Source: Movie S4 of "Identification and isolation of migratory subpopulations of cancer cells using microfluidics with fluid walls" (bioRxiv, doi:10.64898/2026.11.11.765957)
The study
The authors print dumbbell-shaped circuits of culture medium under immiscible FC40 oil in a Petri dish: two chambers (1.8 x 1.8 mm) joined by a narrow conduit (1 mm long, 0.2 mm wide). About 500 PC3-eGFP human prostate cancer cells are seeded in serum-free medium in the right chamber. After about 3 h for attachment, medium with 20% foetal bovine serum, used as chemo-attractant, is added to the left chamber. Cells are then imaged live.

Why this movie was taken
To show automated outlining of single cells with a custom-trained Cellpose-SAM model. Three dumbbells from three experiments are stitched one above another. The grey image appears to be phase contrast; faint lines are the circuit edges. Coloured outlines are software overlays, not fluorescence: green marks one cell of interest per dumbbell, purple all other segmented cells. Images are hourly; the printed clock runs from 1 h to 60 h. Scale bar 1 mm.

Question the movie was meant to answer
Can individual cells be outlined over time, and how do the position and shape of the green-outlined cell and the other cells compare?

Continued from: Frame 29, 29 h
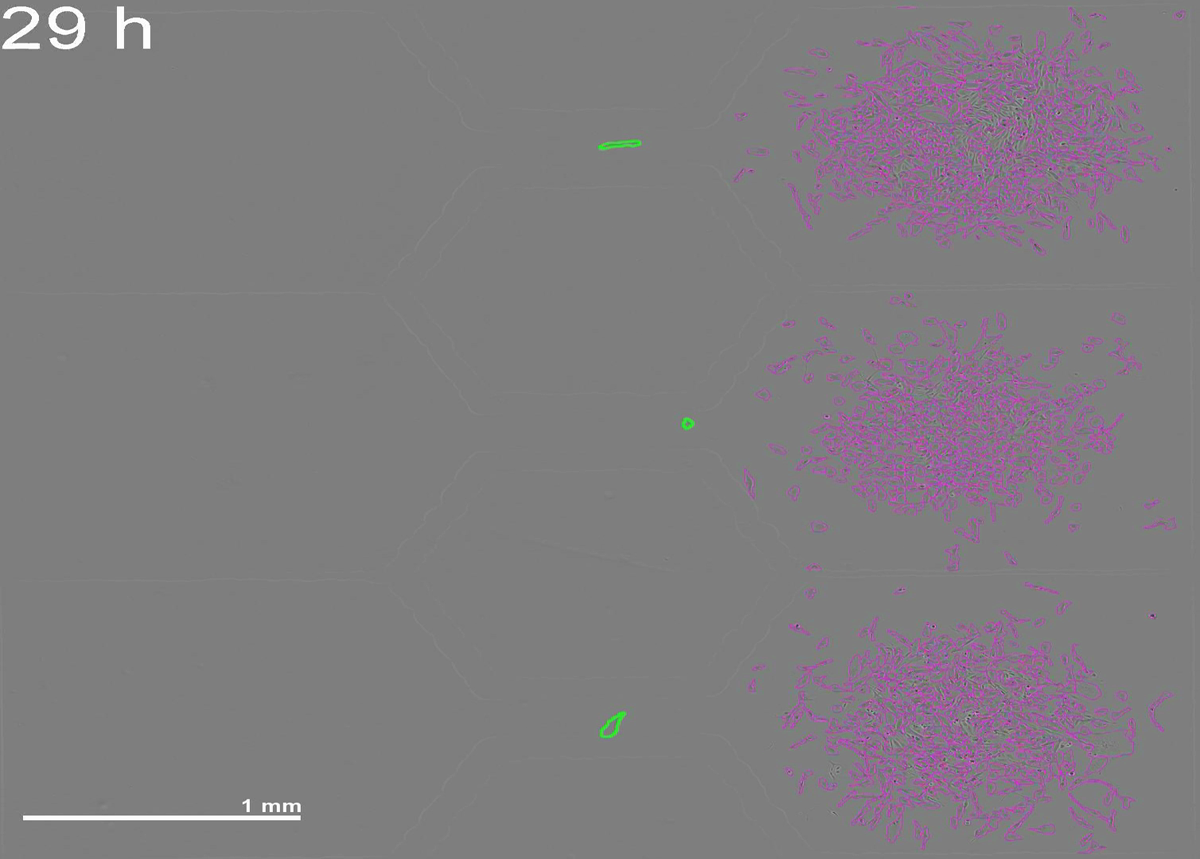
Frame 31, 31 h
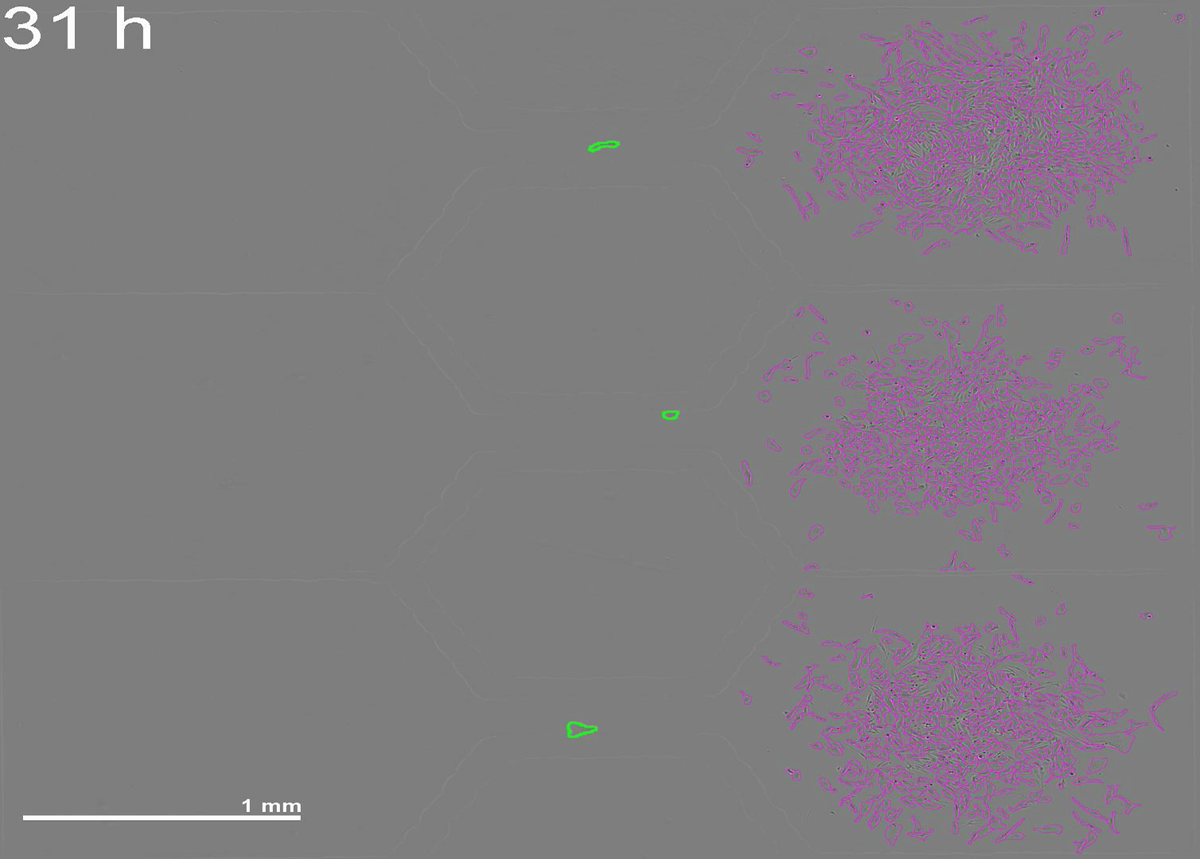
All three tracked cells again face the serum, so the previous upset in direction was temporary. The small cell turns from slightly crosswise at 29 h to oblique and heads serumward, first at nearly 80 µm/h while still sliding sideways to the conduit wall, then at about 35 µm/h along it. Its outline stays single and never rounds up, so this is repolarisation rather than division.

The leader swings from oblique to axial and regains about 0.16 mm, ending as a wedge with a broad front and tapered rear. One Rac-driven lamellipodium has probably outcompeted its rivals.

The former wanderer shortens from 0.2 to about 0.1 mm by 30 h with almost no net travel, then re-extends and advances about 95 µm. Its front withdraws further than its rear draws in, so slow rear detachment alone cannot explain its earlier length; myosin II probably contracted a weakly anchored front.

Renewed serumward polarity fits gradient guidance, but the conduit's axis could also favour it, and no neighbours have entered.

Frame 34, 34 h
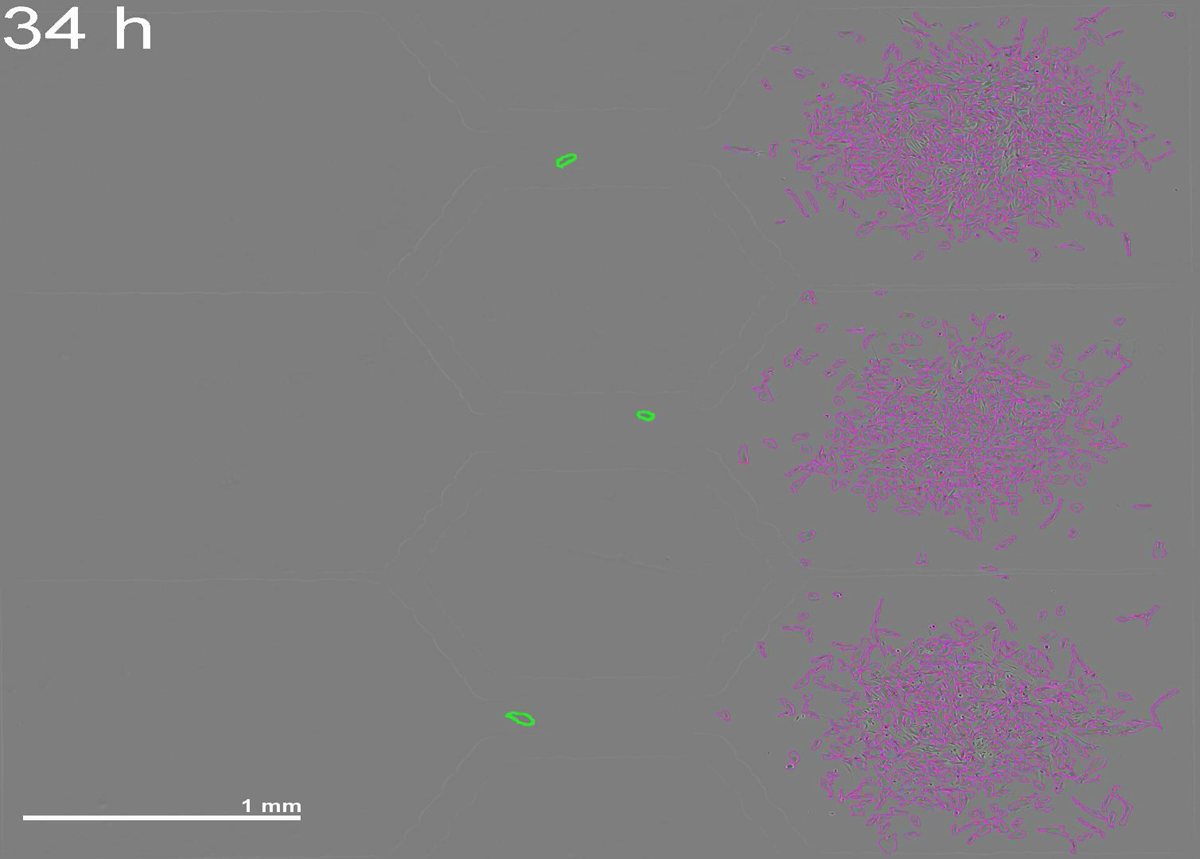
All three tracked cells keep their serumward polarity, and the leader shows that a cell can go fast without stretching. It draws in its tapered rear by 32 h and travels about 100-140 µm/h while rounded, its fastest yet, then slows to about 60 µm/h as it re-elongates. Its front is now about 0.1 mm from the serum-side mouth. Stored tension released by rear detachment, probably myosin II-driven, could explain the first step; continued speed at 33 h implies renewed front traction too.

The small cell moves steadily at about 40 µm/h and stays compact, so its reversal was transient. The former wanderer advances, makes almost no axial gain at 33 h while it turns oblique, shortens and slides sideways, then covers more than 0.1 mm as it crosses the conduit. Its front probably repolarised before axial traction resumed.

Neighbours now approach too: one in the leader's chamber moves over 0.1 mm to the conduit threshold, and another in the former wanderer's chamber extends a slender body there. This weakens the view of the tracked cells as lone exceptions, but most of each island stays behind.

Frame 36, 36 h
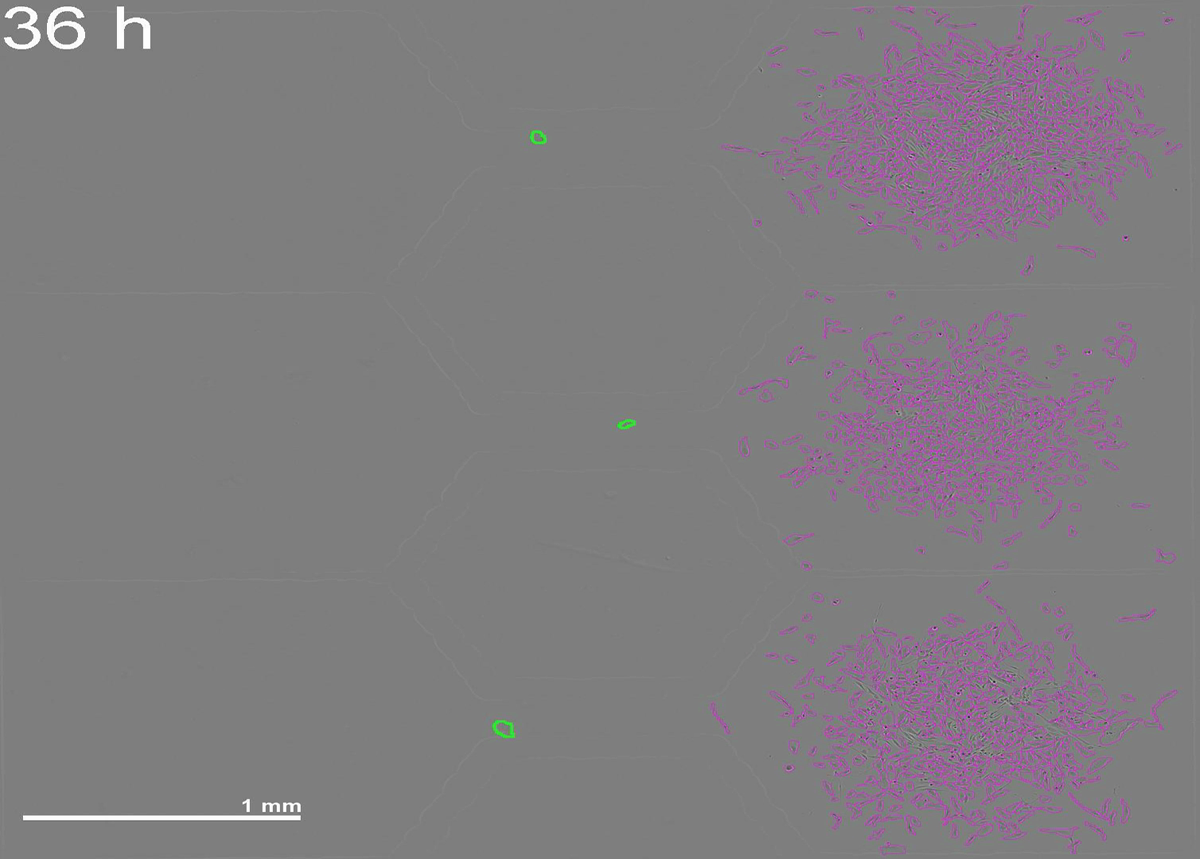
The three tracked cells keep moving serumward, but each changes shape differently as it goes. The leader advances in two steps. By 35 h its rear draws in by roughly 40 µm while a thin, hooked process holds the front nearly in place; by 36 h the body is broad and the front has moved on about 50 µm, close to the serum-side mouth. This probably reflects myosin II retraction against an anchored front, then renewed Rac-driven spreading.

The former wanderer gains about 110 µm as its oblique body contracts into a wedge, then turns aside: it stays compact and travels about 130 µm sideways, over half the conduit's width, with little axial gain. This is its fastest hour yet, so direction changes without loss of speed, and a serum gradient, if sensed, steers it only loosely. The small cell holds about 50-65 µm/h, shortening, then lengthening obliquely.

In the leader's chamber, the neighbour at the threshold stretches across the conduit mouth rather than along it, reaching about 0.2 mm with thick ends and a thin middle by 36 h. No neighbour is yet inside a conduit.

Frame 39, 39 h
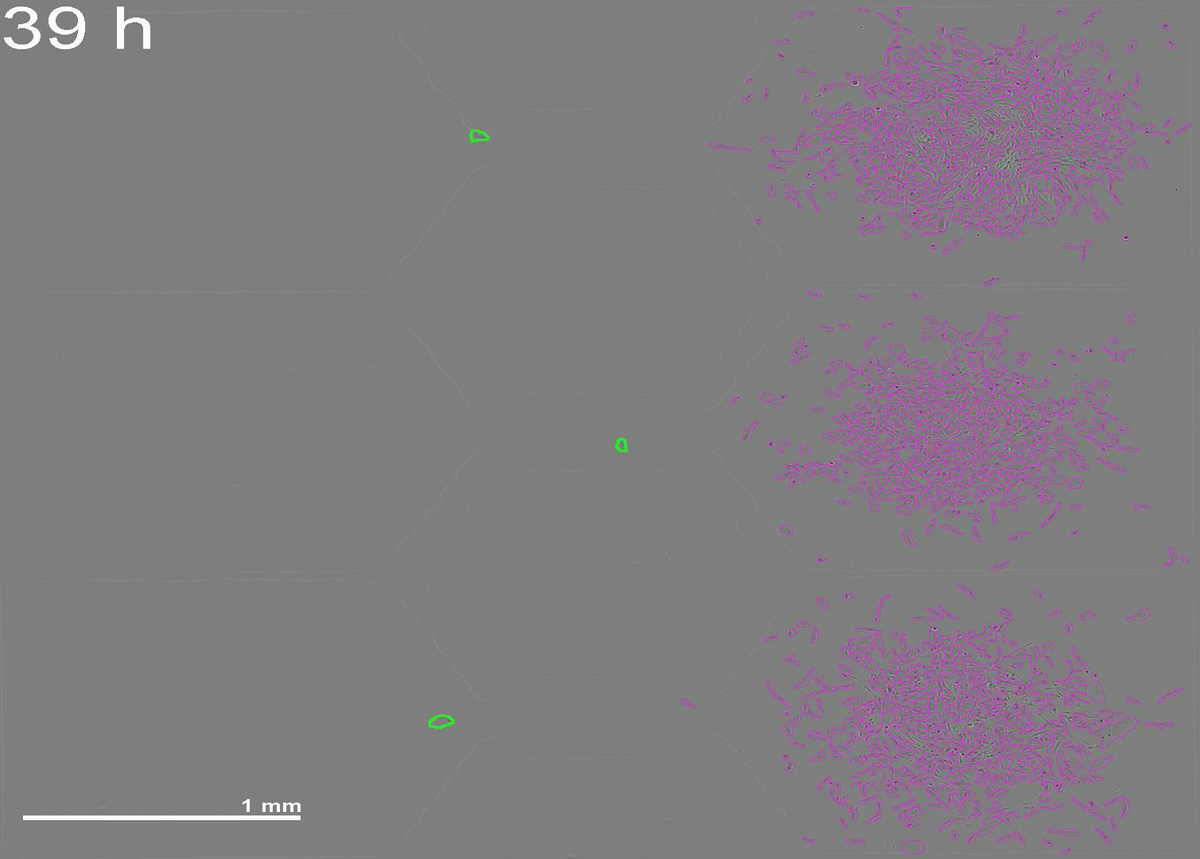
The leader leaves its conduit for the serum-side funnel, travelling about 120-125 µm/h before slowing to roughly 70, while alternating between elongated and rounded forms. It stays fast where widening should flatten the gradient, so stored polarity or serum-driven chemokinesis may now sustain it. The former wanderer resumes axial travel at about 90-120 µm/h, staying short, and reaches its own serum-side mouth; its sideways turn was brief.

The small cell instead turns across its conduit. It gains about 35 µm, stops, then slips back slightly while moving sideways at about 60 µm/h, its long axis ending crosswise. Its speed is maintained while its Rac-driven front has probably reoriented, so the gradient, if sensed, does not enforce direction.

In the leader's chamber, the stretched neighbour becomes two cells by 37 h, which pull apart in opposite directions. Either two overlapping cells separated or one divided late; only one compact outline was there at 34 h, but no rounding was caught. The front one becomes the first neighbour inside a conduit, about 0.15 mm in. The other loses its outline by 39 h, yet its thin body is still visible beside the funnel wall.

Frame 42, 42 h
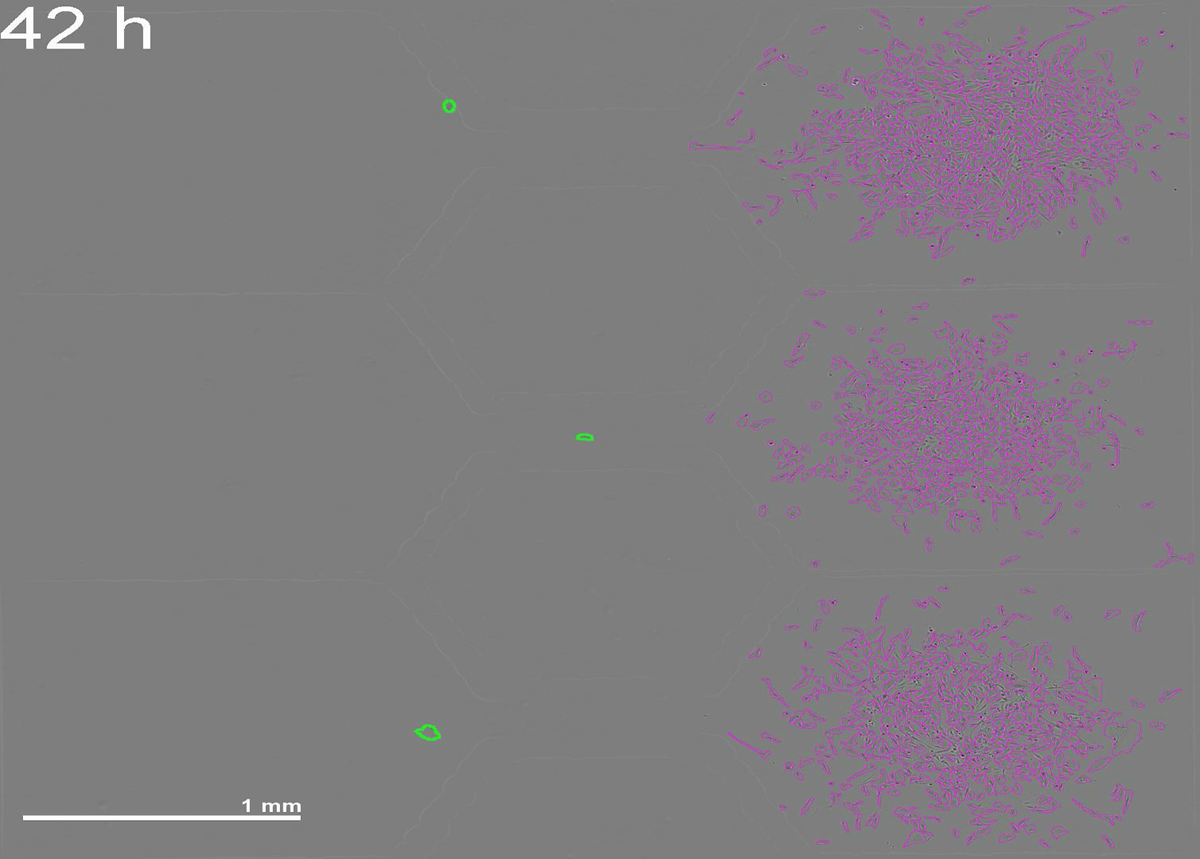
The small cell regains serumward travel after realigning, while the two cells past their conduits lose speed. Its long axis swings from crosswise to axial by 40 h, and its speed then rises from about 40 to 75 µm/h, as expected when a Rac-driven front is re-established before traction.

The former wanderer slows from about 115 to 60 µm/h, rounding and turning sideways until it sits at the funnel's fluid wall. The leader drops from about 45 to 25 µm/h and becomes broad and angular, perhaps with competing protrusions. A flatter gradient could weaken guidance here, but wall contact and adhesion cycles could also explain this. The leader's slowing argues against serum-driven chemokinesis alone keeping it fast.

More neighbours arrive. In the former wanderer's chamber, a slender cell moves its body into the conduit while a long thin tail lags, stretching its outline to about 0.27 mm; slow rear release in a single cell explains this best. Another neighbour reaches the small cell's conduit. In the leader's chamber, the cell beside the funnel wall is outlined again and lengthens. The neighbour inside the conduit gains a little more until 40 h, then retreats and narrows, losing its outline at 42 h though a thin body remains visible.

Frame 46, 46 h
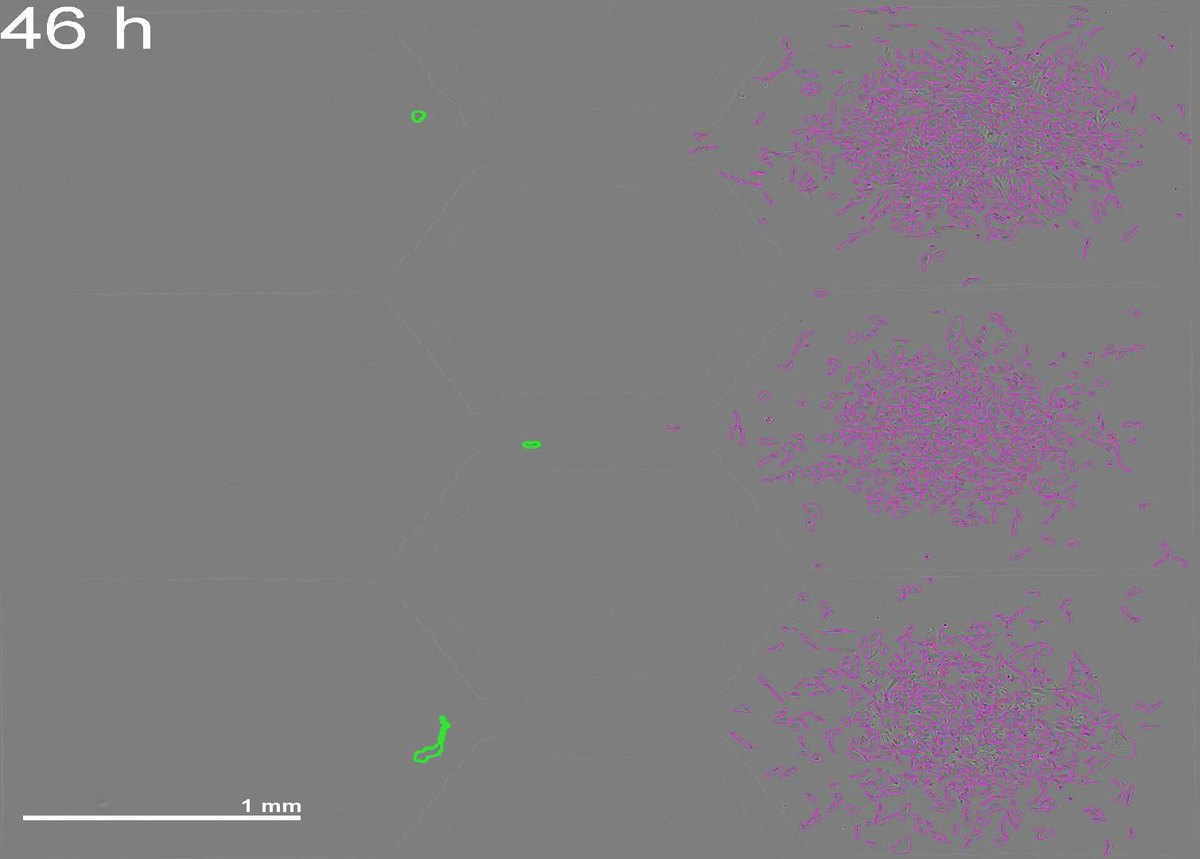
The tracked cells diverge again: two make ground while the leader spends its effort on shape. The leader first slips back toward its conduit by roughly 75 µm and swings crosswise by 44 h. It then stretches into a kinked outline more than 0.3 mm long by 46 h, with a broad body turning toward the serum chamber and a thin, knobbed arm reaching back across the funnel that stays put. A rear that adhesions will not release, or competing Rac-driven ends, could explain length without travel. No second cell was visible at the knob's position before the arm appeared, so the arm probably belongs to the leader.

The former wanderer stays compact, leaves the funnel wall and advances at about 45-65 µm/h before slowing in the last hour, so wall contact did not trap it. The small cell holds 60-80 µm/h, again without long extension.

A neighbour enters the small cell's conduit at about 45 µm/h. In the former wanderer's conduit, the slender cell draws in its tail and shortens without advancing its front, while a second, smaller cell arrives beside it. In the leader's circuit, the first neighbour backs out to the threshold, so entry is reversible.

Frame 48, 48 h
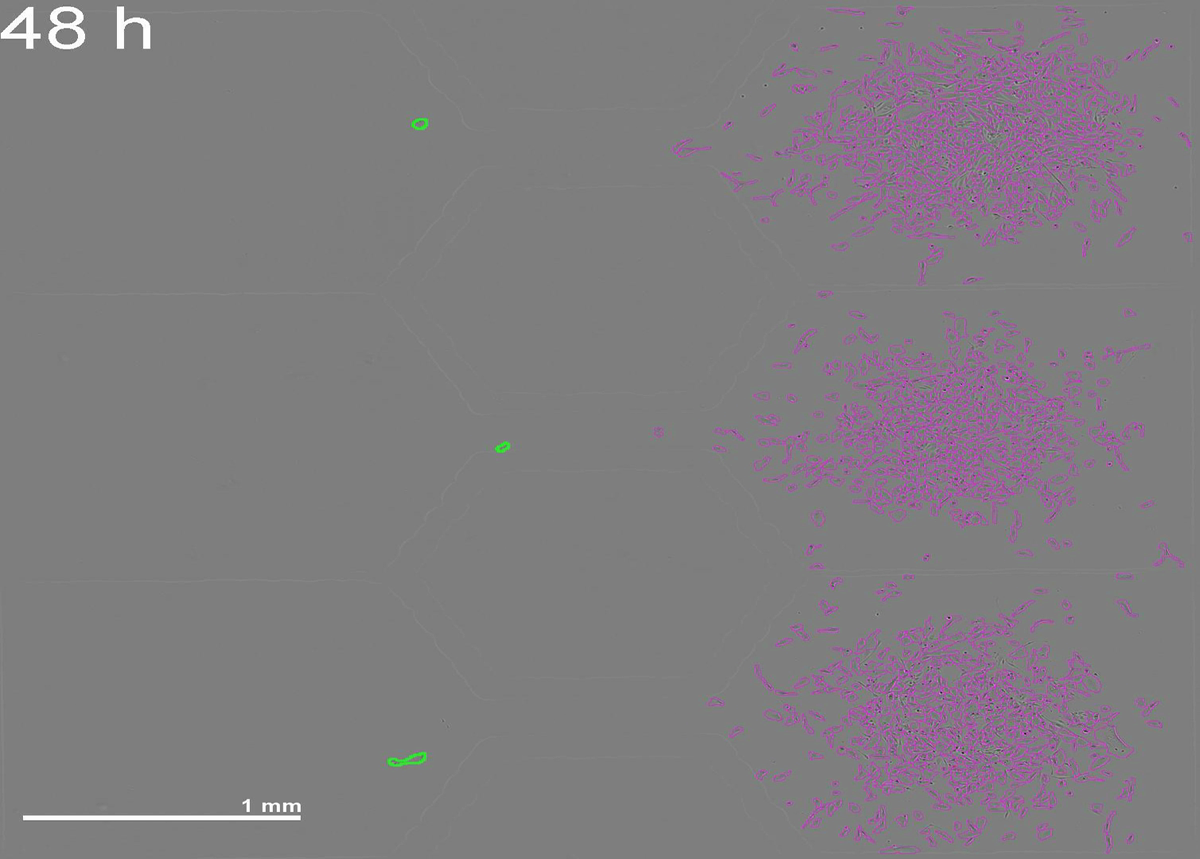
The leader now turns its stretch into travel, but appears to tear off its rear. By 47 h its outline no longer includes the thin arm, about 0.2 mm of it, while the front advances roughly 65 µm and the body straightens; the front then gains another 60 µm. Thin, unoutlined material remains where the arm's knob was anchored and becomes two small bodies by 48 h. Probably myosin II tension broke or stripped the arm from adhesions that would not release, leaving cell fragments behind; a small separate cell is less likely, since none was visible there earlier. By 48 h the leader has two lobes joined by a narrow waist. Front-rear tension could thin the middle; late division remains possible, though no rounding was seen.

The former wanderer nearly stalls. It stays compact and drifts crosswise at only 20-30 µm/h, away from the wall, so its slowing probably reflects lost polarity rather than confinement. The small cell tilts yet holds about 65-75 µm/h, nearing its serum-side mouth.

The neighbour in the small cell's conduit advances steadily at nearly 40 µm/h, and two others reach the threshold behind it. In the former wanderer's conduit, the front outline gains nearly 0.1 mm. Recruitment is growing but still sparse.

